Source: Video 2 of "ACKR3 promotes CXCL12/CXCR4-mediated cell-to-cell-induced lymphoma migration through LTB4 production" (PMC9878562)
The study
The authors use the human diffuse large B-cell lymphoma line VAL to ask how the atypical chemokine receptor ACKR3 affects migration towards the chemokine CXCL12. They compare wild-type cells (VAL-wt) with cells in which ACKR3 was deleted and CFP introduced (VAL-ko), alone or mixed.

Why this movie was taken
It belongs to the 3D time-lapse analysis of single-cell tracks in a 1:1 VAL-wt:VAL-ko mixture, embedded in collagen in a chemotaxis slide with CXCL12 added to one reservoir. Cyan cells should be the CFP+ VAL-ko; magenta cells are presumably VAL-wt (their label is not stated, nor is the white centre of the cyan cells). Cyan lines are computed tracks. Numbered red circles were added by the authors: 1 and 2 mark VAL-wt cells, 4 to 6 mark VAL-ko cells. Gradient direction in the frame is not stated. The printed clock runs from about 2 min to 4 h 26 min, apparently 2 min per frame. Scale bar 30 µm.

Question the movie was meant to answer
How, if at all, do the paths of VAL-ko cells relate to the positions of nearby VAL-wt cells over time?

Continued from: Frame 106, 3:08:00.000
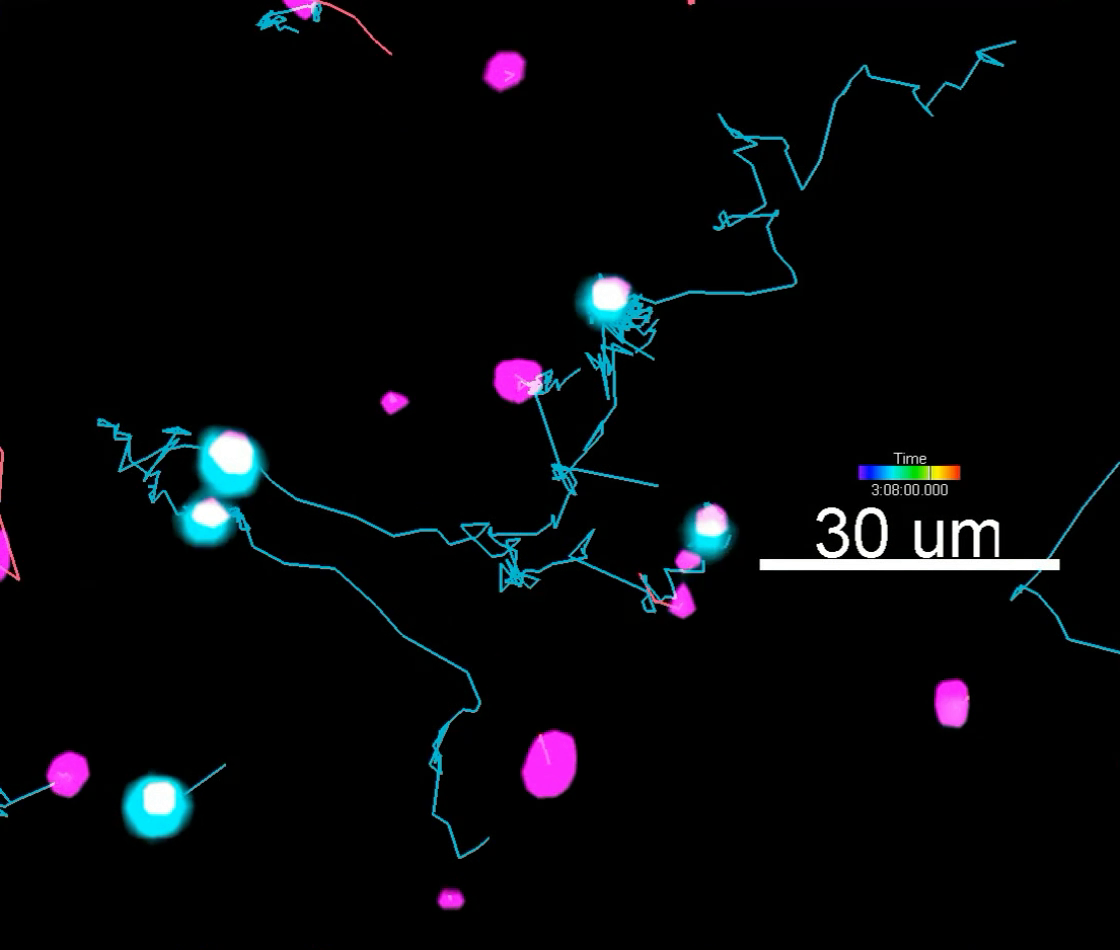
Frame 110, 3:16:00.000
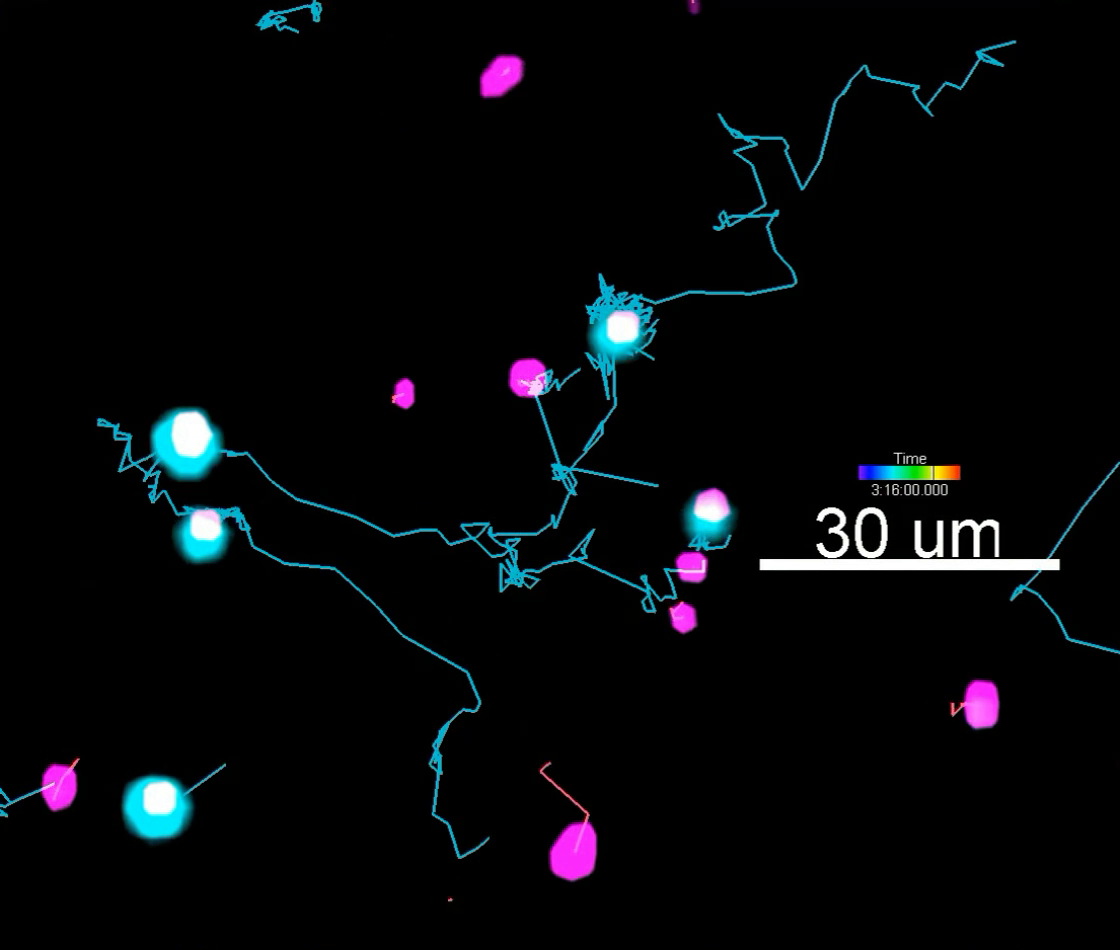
VAL-ko 5 restarts after its pause and pulls away from VAL-ko 4, which argues against stable adhesion between the two ACKR3-lacking cells. It moves about 5 µm in the first 2 min and a further 2 µm by 3 h 12 min. It then swings back 2–3 µm and rounds up, consistent with a brief burst of polarity that was not sustained. VAL-ko 4 shifts only about 1 µm, so their gap widens from 6 to about 10 µm. A VAL-wt cell skirting the edge of the field lies roughly 20 µm away on the side VAL-ko 5 first moves toward. Attraction to it is conceivable, but so are the imposed gradient and spontaneous movement.

The former VAL-wt partner runs about 11 µm between 3 h 12 and 3 h 16 min, ending some 56 µm from VAL-ko 5, unpursued.

VAL-ko 6 swings back and forth by 2–3 µm within the tangle, 10–13 µm from the nearly stationary VAL-wt cell 2, which still fits local retention. The unnumbered VAL-ko cell also stays 4–5 µm from its small, weakly CFP-positive neighbour, but as neither travels, this may be plain immobility.

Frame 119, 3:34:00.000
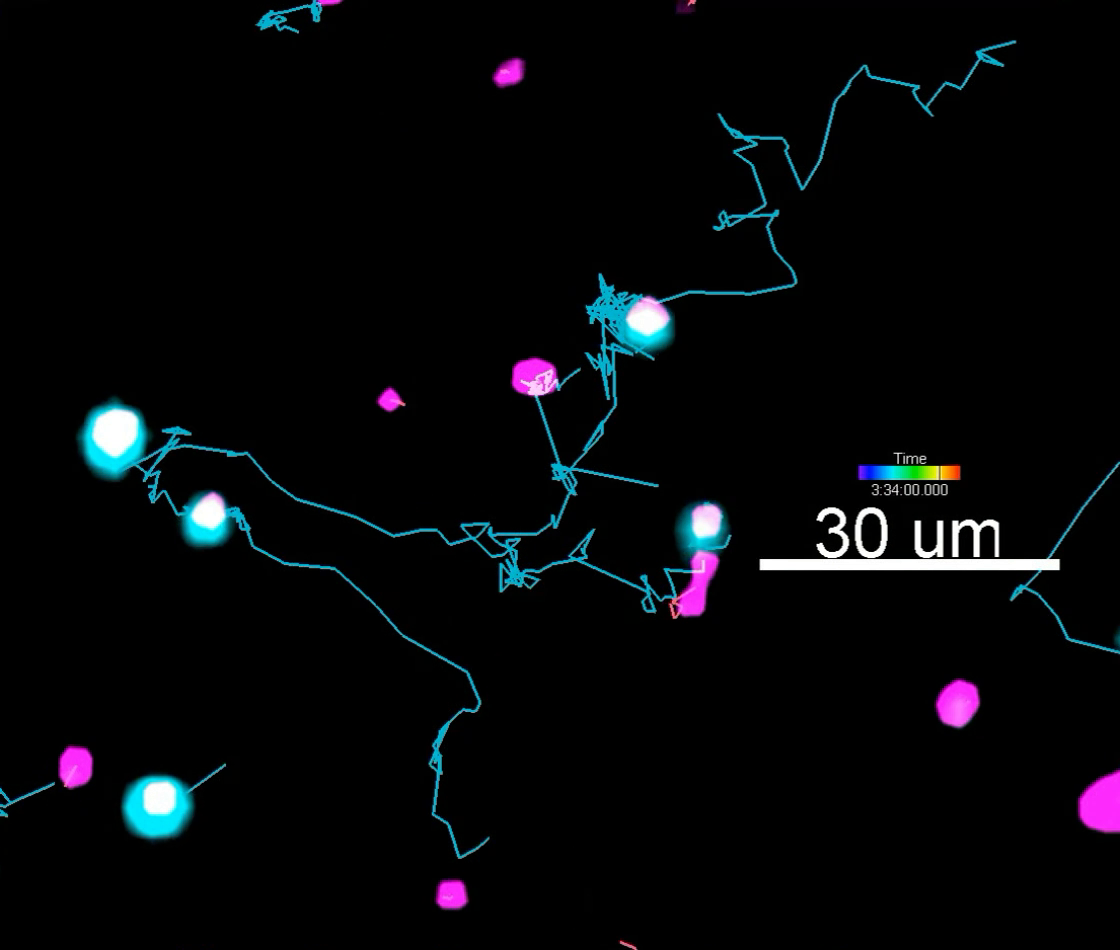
VAL-ko 5 makes a second, looping departure from VAL-ko 4, again without stable adhesion between these ACKR3-lacking cells. It swings down around VAL-ko 4 until they are about 7 µm apart and touch in projection at 3 h 22 min. It swings back about 5 µm by 3 h 26 min, then crawls outward, widening the gap to about 12 µm while VAL-ko 4 barely moves. Such reversals suit unstable amoeboid polarity. No VAL-wt cell is visible within about 25 µm at the end, so nearby attraction is not evident, though one could lie outside the field. The former partner runs out of the field, unpursued.

VAL-ko 6 shuffles 8–12 µm from the stationary VAL-wt cell 2, then shifts about 4 µm away after 3 h 30 min, to about 12 µm; this may be another excursion or the start of departure.

In the lower cluster, two small profiles join into a dumbbell, separate and rejoin. They may be one cell pinched in a matrix pore, so the count of two small neighbours is uncertain, as is their genotype given their weak CFP. The adjacent VAL-ko cell hardly travels, so its stay need not mean retention.

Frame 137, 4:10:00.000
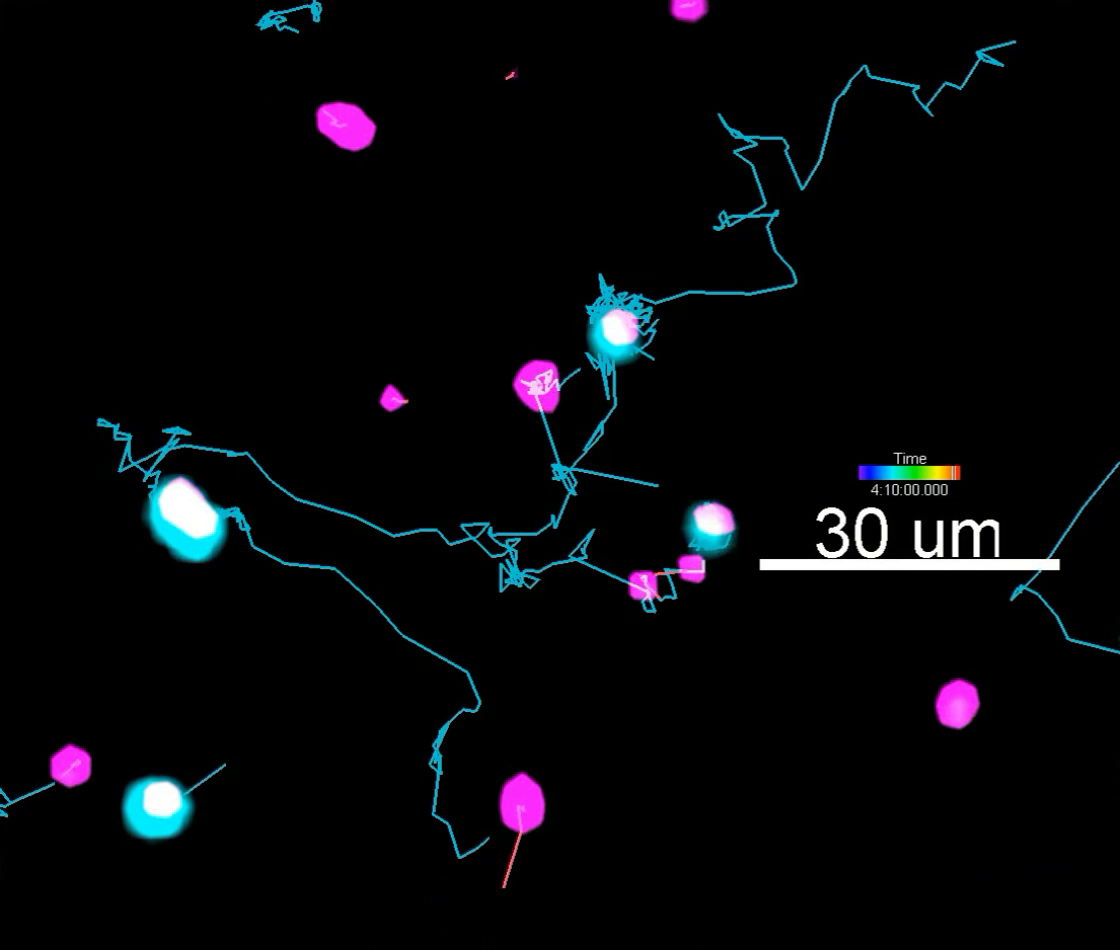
VAL-ko 5 turns back to VAL-ko 4, so its outward loop was an excursion rather than a departure. It drifts out until they are about 15 µm apart at 3 h 46 min, then returns in steps of 1–3 µm from about 3 h 50 min. The gap narrows to 6–7 µm by 4 h 04 min, and by 4 h 10 min the two profiles have apparently merged into one elongated outline, as overlap in projection or contact would produce. No VAL-wt cell is visible within about 20 µm, so this reunion needs no adjacent VAL-wt cell. A cue between ACKR3-lacking cells, a residual local cue or a reused collagen channel could explain it. A VAL-wt cell entering on the opposite side is not followed.

VAL-ko 6 also stays: it swings within the tangle and ends about 9 µm from VAL-wt cell 2, consistent with loose retention without visible contact. The lower VAL-ko cell remains about 4–5 µm from its nearest small neighbour. The dumbbell resolves repeatedly into two profiles, favouring two cells over one pinched cell, though their weak CFP still leaves their genotype open.

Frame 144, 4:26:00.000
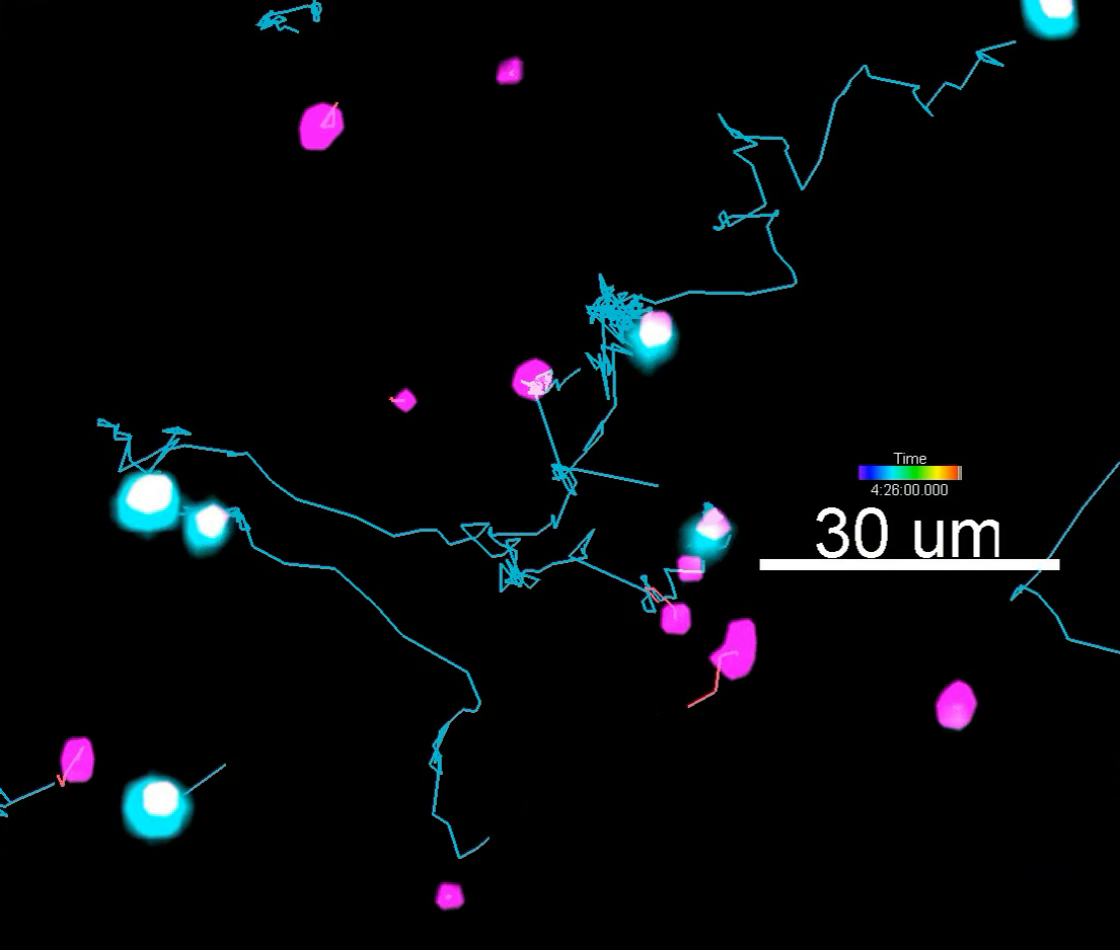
VAL-ko 4 and 5 remain neighbours, and their merged outline resolves into two cells, so the reunion was overlap or contact rather than fusion. Two profiles show by 4 h 18 min, overlap again, then end about 6–7 µm apart. The outer cell, probably VAL-ko 5, pivots around its partner, as loosely attached or matrix-confined amoeboid cells can. No VAL-wt cell lies within about 20 µm.

A VAL-wt cell crawls some 28 µm toward the lower cluster, fastest before 4 h 14 min, and slows about 12 µm from the VAL-ko cell there, so here the wild-type cell does the approaching. That VAL-ko cell stays about 4 µm from its small, weakly CFP-positive neighbour. The imposed gradient or a cue from the cluster could draw the VAL-wt cell.

VAL-ko 6 drifts from about 9 to 13 µm from the nearly stationary VAL-wt cell 2, still within its earlier range. Overall, loose lingering near the slow VAL-wt cell 2 is clearer than pursuit of fast ones, but VAL-ko 4 has lingered more tightly with no VAL-wt cell visible beside it. These few tracks cannot separate a local cue from the gradient, matrix or chance.

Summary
VAL cells of both genotypes crawl through collagen in an amoeboid way, alternating runs with long pauses. CXCL12 typically drives such crawling through CXCR4, while ACKR3 can bind and remove it; neither molecule is seen here, so local gradient shaping is a guess. In earlier work only about 15% of cultured VAL cells showed ACKR3 at the surface (PMC5689594), so cells 1 and 2 may or may not scavenge.

VAL-ko 5 probably reaches VAL-wt cell 2 by 4 min and stays within about 12 µm until roughly 1 h 24 min. It then departs, meets a passing VAL-wt cell (2 h 30–2 h 46) and runs to VAL-ko 4 by about 3 h. VAL-ko 4 had already run (32–46 min) to within about 10 µm of VAL-wt cell 1's starting place, which cell 1 left in the first minutes. VAL-ko 6 appears about 55 µm from cell 2, runs to it (2 h 02–2 h 28) and lingers about 8–13 µm away to the end. Fast VAL-wt cells pass largely unpursued; one, possibly cell 1, passes cell 2, joins the lower cluster and later squeezes past VAL-ko 5. Many cells shift left by about 2–6 µm, mostly in the first 16 min, and some then hold position for hours, so early gel or stage settling is likely.

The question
The movie answers partly. Three tracked VAL-ko cells are found at places where a VAL-wt cell is or had been: VAL-ko 5 and later 6 beside cell 2 (0:38, 3:08, 4:26), and VAL-ko 4 then 5 near cell 1's vacated position (0:02 compared with 1:44 and 3:08). They then linger, loosely and without stable contact. VAL-ko 6's approach is the clearest case, because cell 2 stays put; VAL-ko 5's drawn track begins already beside it. Sustained pursuit of a moving VAL-wt cell is not seen. Lingering does not require a VAL-wt cell: from 48 min VAL-ko 4 stays put with none visible within about 18 µm. Nor is gathering special to VAL-ko cells: in a companion movie two VAL-wt cells stay about 8–16 µm apart for some 2 h. Attraction by VAL-wt cells or a residual cue fits, but few selected tracks, an unstated gradient direction and projected distances cannot exclude CXCL12 guidance, matrix structure or chance. The drawn tracks also exchange identities when cells pass closely (1:18), so CFP is the safer guide to a VAL-ko path.

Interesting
1. VAL-ko 4 and 5 stop where VAL-wt cell 1 had been, about 40 min and 3 h after it left. A deposited cue or altered collagen could persist. Confidence in the convergence is moderate, in its cause low; early settling blurs the site by a few µm. Test: image collagen and bound CXCL12, and compare vacated sites with random ones.

2. VAL-ko 6 shuffles for two hours near cell 2 without visible settled contact, suggesting a short-range soluble cue or a matrix trap. It moves about twice as widely as VAL-ko 4, which lingers alone and later with VAL-ko 5. Confidence is high for the behaviour, low for the mechanism. Test: measure 3D distances with a whole-cell VAL-wt label, surface ACKR3 staining, and CXCR4 blockade, ACKR3 re-expression or a fixed CXCL12-scavenging bead.

3. Nearly immobile cells, such as VAL-wt cell 2 and VAL-ko cells in the lower cluster and lower left corner, coexist with fast runners. The small neighbours in the lower cluster also carry weak CFP that the runners lack, so they may be dim VAL-ko cells. Apparent retention there may therefore be simple immobility among cells of uncertain genotype. Confidence is high for the difference in motility, moderate for the weak CFP, low for its cause. Test: calibrate CFP on pure populations, add viability and CXCR4 reporters, and classify tracks by motility before measuring encounters.

